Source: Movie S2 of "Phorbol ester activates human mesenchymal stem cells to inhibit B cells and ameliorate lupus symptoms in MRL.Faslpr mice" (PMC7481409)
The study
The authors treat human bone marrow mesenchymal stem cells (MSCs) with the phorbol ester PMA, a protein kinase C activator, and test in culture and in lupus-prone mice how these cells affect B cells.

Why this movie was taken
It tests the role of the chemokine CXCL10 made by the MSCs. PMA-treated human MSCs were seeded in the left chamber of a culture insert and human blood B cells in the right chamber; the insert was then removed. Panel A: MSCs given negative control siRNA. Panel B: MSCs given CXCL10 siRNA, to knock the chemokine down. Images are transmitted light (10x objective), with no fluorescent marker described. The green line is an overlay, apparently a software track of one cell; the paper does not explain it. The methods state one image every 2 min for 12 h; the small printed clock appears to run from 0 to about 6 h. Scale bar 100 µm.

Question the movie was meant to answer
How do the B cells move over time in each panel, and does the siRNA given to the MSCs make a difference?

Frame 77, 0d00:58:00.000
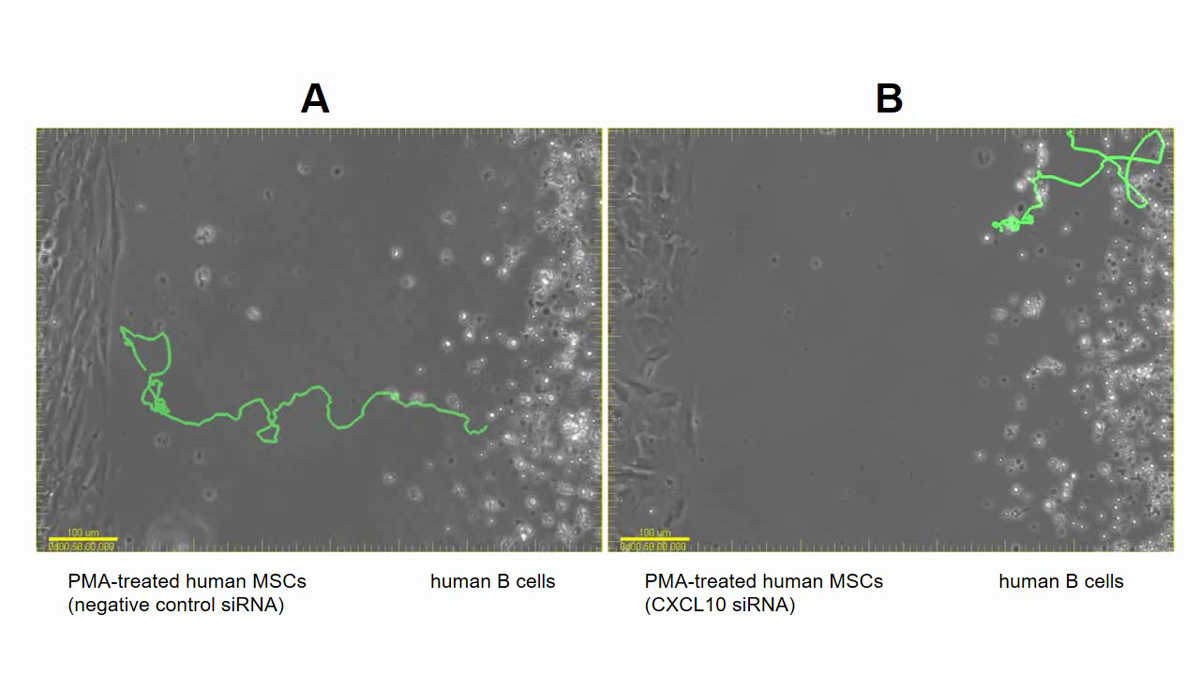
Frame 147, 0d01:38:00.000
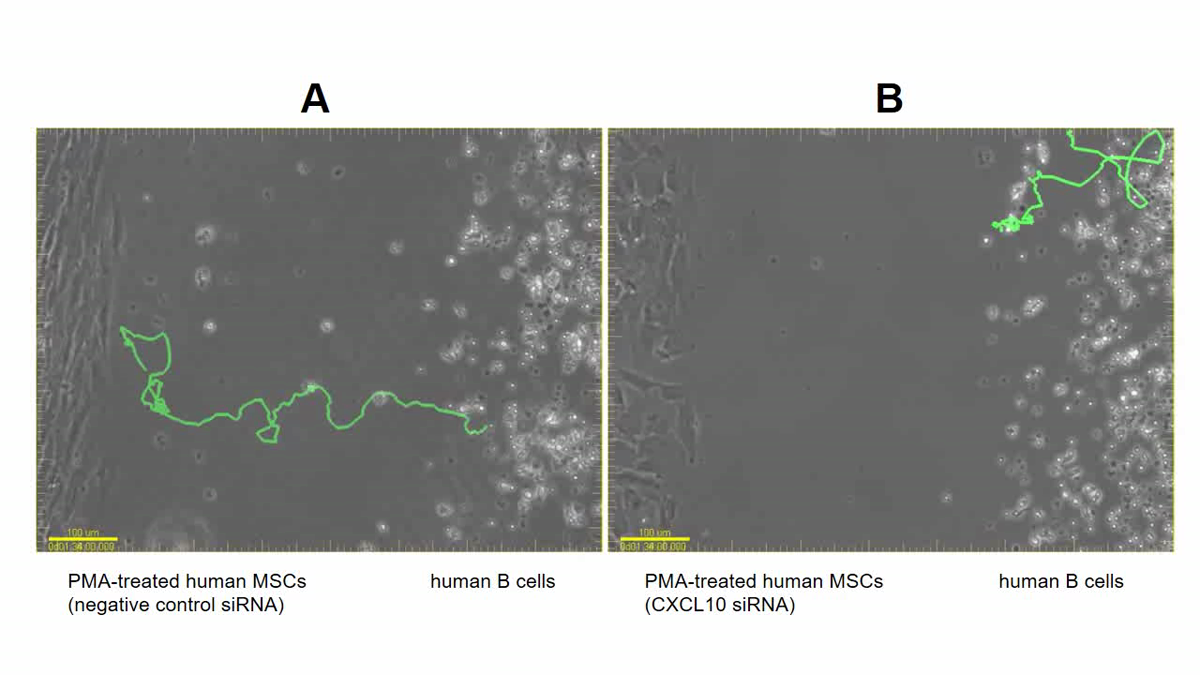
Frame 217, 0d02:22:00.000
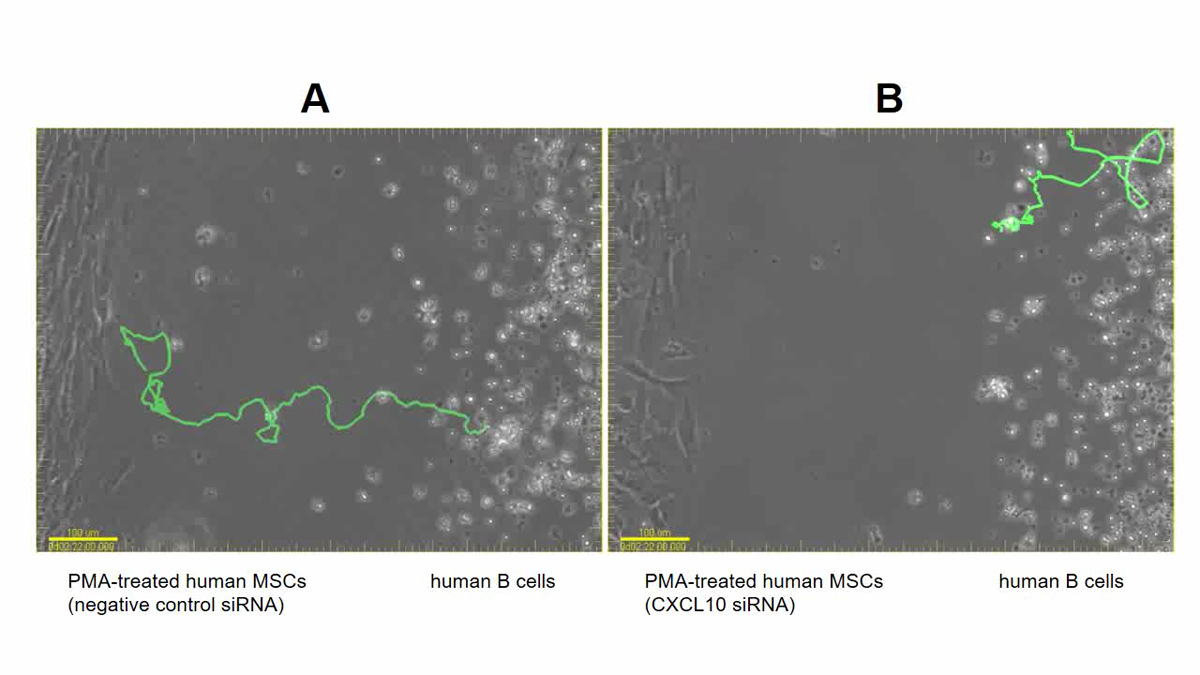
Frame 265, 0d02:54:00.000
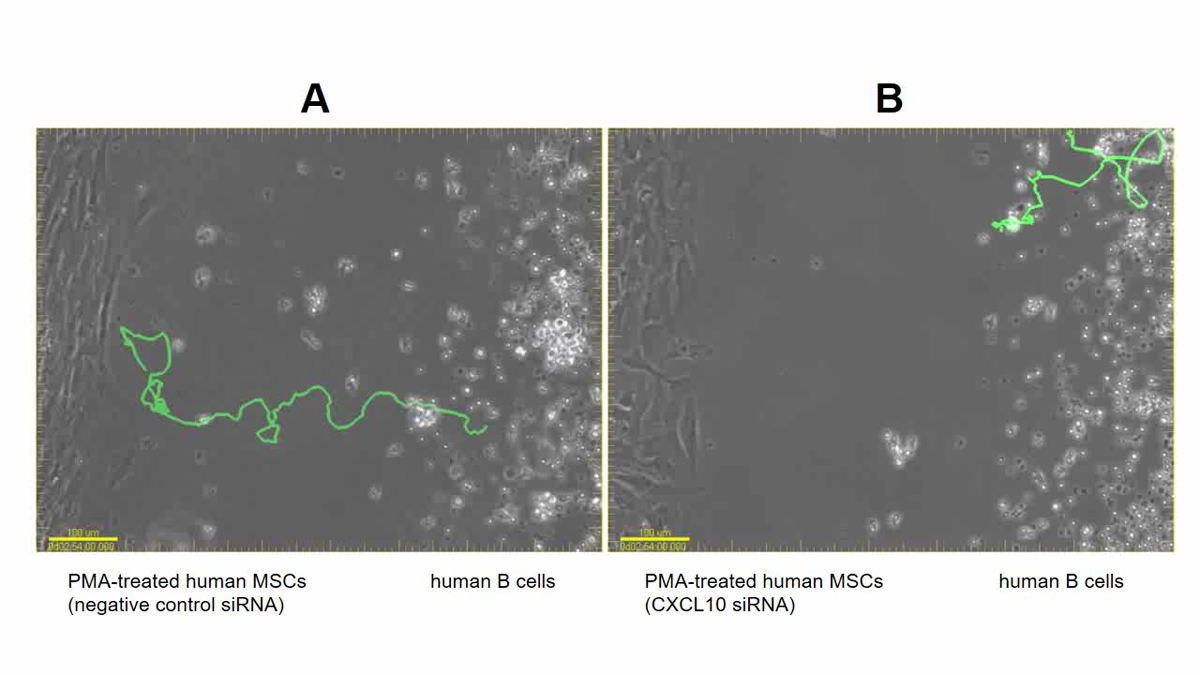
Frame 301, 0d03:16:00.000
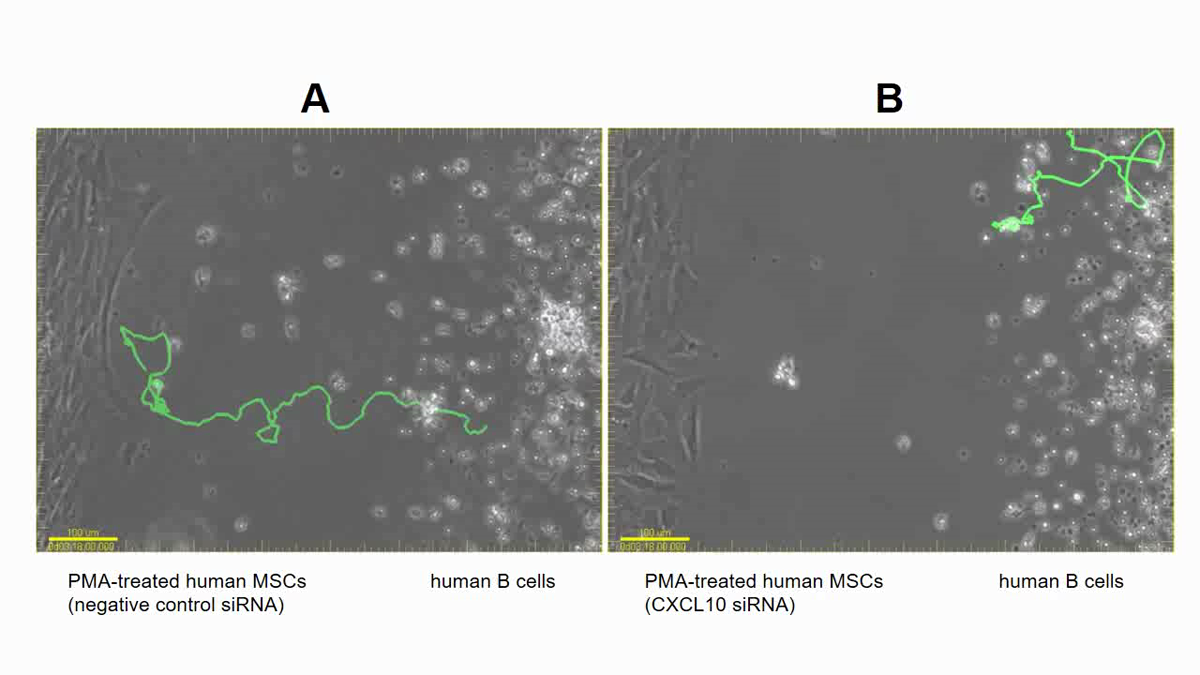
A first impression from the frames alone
Many crossing 'single cells' look too large to be single resting B cells. Against the scale bar, many ringed bodies in the control gap measure roughly 20-30 µm including halo, and some look double or elongated with an internal line. The units within the large aggregate look about half that size, and small bright bodies near 10 µm tend to stay put. Resting human B cells are known to be under about 10 µm. The movers may therefore be doublets and small groups, activated blasts, or contaminating larger leukocytes. If so, counts and single-cell speeds refer partly to multicellular units, and the responding subset may be defined by size or activation state. Halo and compression inflate the sizes.

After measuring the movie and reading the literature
Halo inflates the size of migrating B cells
Cells crossing the gap look 20-25 micrometres wide, but halo and blur add much of that width and mouse B cells filmed the same way look just as wide, so most can be single cells of perhaps 9-15 micrometres, while about one moving object in seven is clump-sized.

Whether each body crossing the gap is one cell cannot be decided here: no nuclear or identity label exists. What can be tested is whether apparent size forces the first reader's conclusion. It does not.

The large appearance is real. With a legible 100 um bar, compact bodies in the control gap have a median footprint of 22.7 um (216 detections). But the figure depends on where the edge is drawn, falling from 24.4 to 13.9 um as the threshold rises.

Two controls help. A simulation of single spheres in positive phase contrast, with assumed optics, shows that a 12 um sphere gives 19.7, 16.8 and 14.0 um at three thresholds, near the observed 21.9, 17.6 and 13.9. This also goes against the simplest version of my reading: 7-9 um spheres reach 20 um in only 14 of 72 settings. Halo is a large part, not all; many cells may be flattened, or modestly larger than a resting cell. Second, mouse B cells under the same stated microscope and objective look as large (25.1 um control gap, 342 detections), although lupus-prone mouse cells may be enlarged too.

Does size mark the responders? Over all tracks, movers are larger (21.2 versus 12.4 um, p=0.003), but the still class is dim and includes specks. Among bright objects in the human panels there is no clear difference (p=0.53 and 0.20). Pooled over four panels a weak link is significant (rho 0.24, p=0.0007, n=191); without clumps it is 0.15 (p=0.065), and one mouse panel retains it (rho 0.48). A modest size effect is therefore open, while size as the defining feature is unsupported: 14 of 22 small (12-16 um) and 26 of 51 larger (16-30 um) control objects move, whereas under CXCL10 knockdown only 7 of 34 of the larger do.

Part of the interpretation survives. Eight of 56 control movers are at least 30 um, and clumps join and break. The paper's Fig 4D shows clumps inside the counting box, with no counting rule in the passages read. How much this alters its counts was not measured.

Halo inflation of phase-contrast area is published (PMC4260842), and motile B-lineage cells are known to polarise (PMC7010256). Purity of typically >90% leaves contaminants possible. A nuclear dye, used at 10x for leukaemic B cells (PMC9763939), would settle it. Verdict: chiefly an imaging effect, with an ordinary minority of clumps.

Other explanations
Partly activated or spread cells account for the movers: about 17%. For: best simulated match 12 um, above a resting cell; CXCR3 on human B cells is reported mainly in memory/activated subsets (PMC10619489, PMC6061155; search openings only). Against: no stimulus stated in the time-lapse method; no size difference in either human panel without clumps. Flattening of crawling resting cells would look the same.
Most crossers are doublets or groups: about 12%. For: clumps join and split; 8 of 56 movers >=30 um; some elongated bodies are ambiguous (frames 217-342). Against: crest spacing near 9 um, single 12-15 um spheres suffice.
Contaminating larger leukocytes: about 6%. Purity 'typically >90%' leaves room, and a small migrating set could be enriched for them; identity is untested.
Wrong scale bar: unlikely. Label legible; the gap read by eye is about 520 um, near the nominal insert gap recalled as 500 um.

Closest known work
Nearest: PMC4260842 (opened, passages): says that taking phase-contrast halo as cell inflates measured cell area. Same effect; differs in cell types and in lacking this assay. What is left as new here is only the estimate for this movie.
PMC5364506 (opened, passages): halo as a long-known artefact that confuses threshold segmentation.
PMC7010256 (opened, passages): CLL B cells polarise, spontaneously in 10-38%, and polarised ones are more motile; fits elongated movers, but leukaemic cells without MSCs.
PMC9763939 (opened, passages): B-lineage leukaemia/lymphoma cells tracked at 10x phase with nuclear dye, spot diameter set to 9-12 um; the missing test here.
PMC4916421 (opened, no match to search words).
PMC10619489, PMC6061155 (not opened).
From memory only: collective chemotaxis of malignant B-cell clusters to CCL19.

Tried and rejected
First tracking pass kept 111 of about 181 expected images and broke tracks; replaced by every third frame. Centroid-based radial profiles failed on off-centre cores; replaced by short-axis crests. S1 was first scaled as if its bar were 100 um; frame averaging showed 70 um, so 0.65 px/um was used. Aggregate-unit spacing hit the 2 px (2.9 um) floor. First optical simulation used negative phase contrast by mistake; corrected in a check. My earlier statement that the widths are mostly halo and that size does not go with movement was too strong and is narrowed. Nuclear counts from caspase signal in S3 not attempted (apoptotic cells only, no scale).

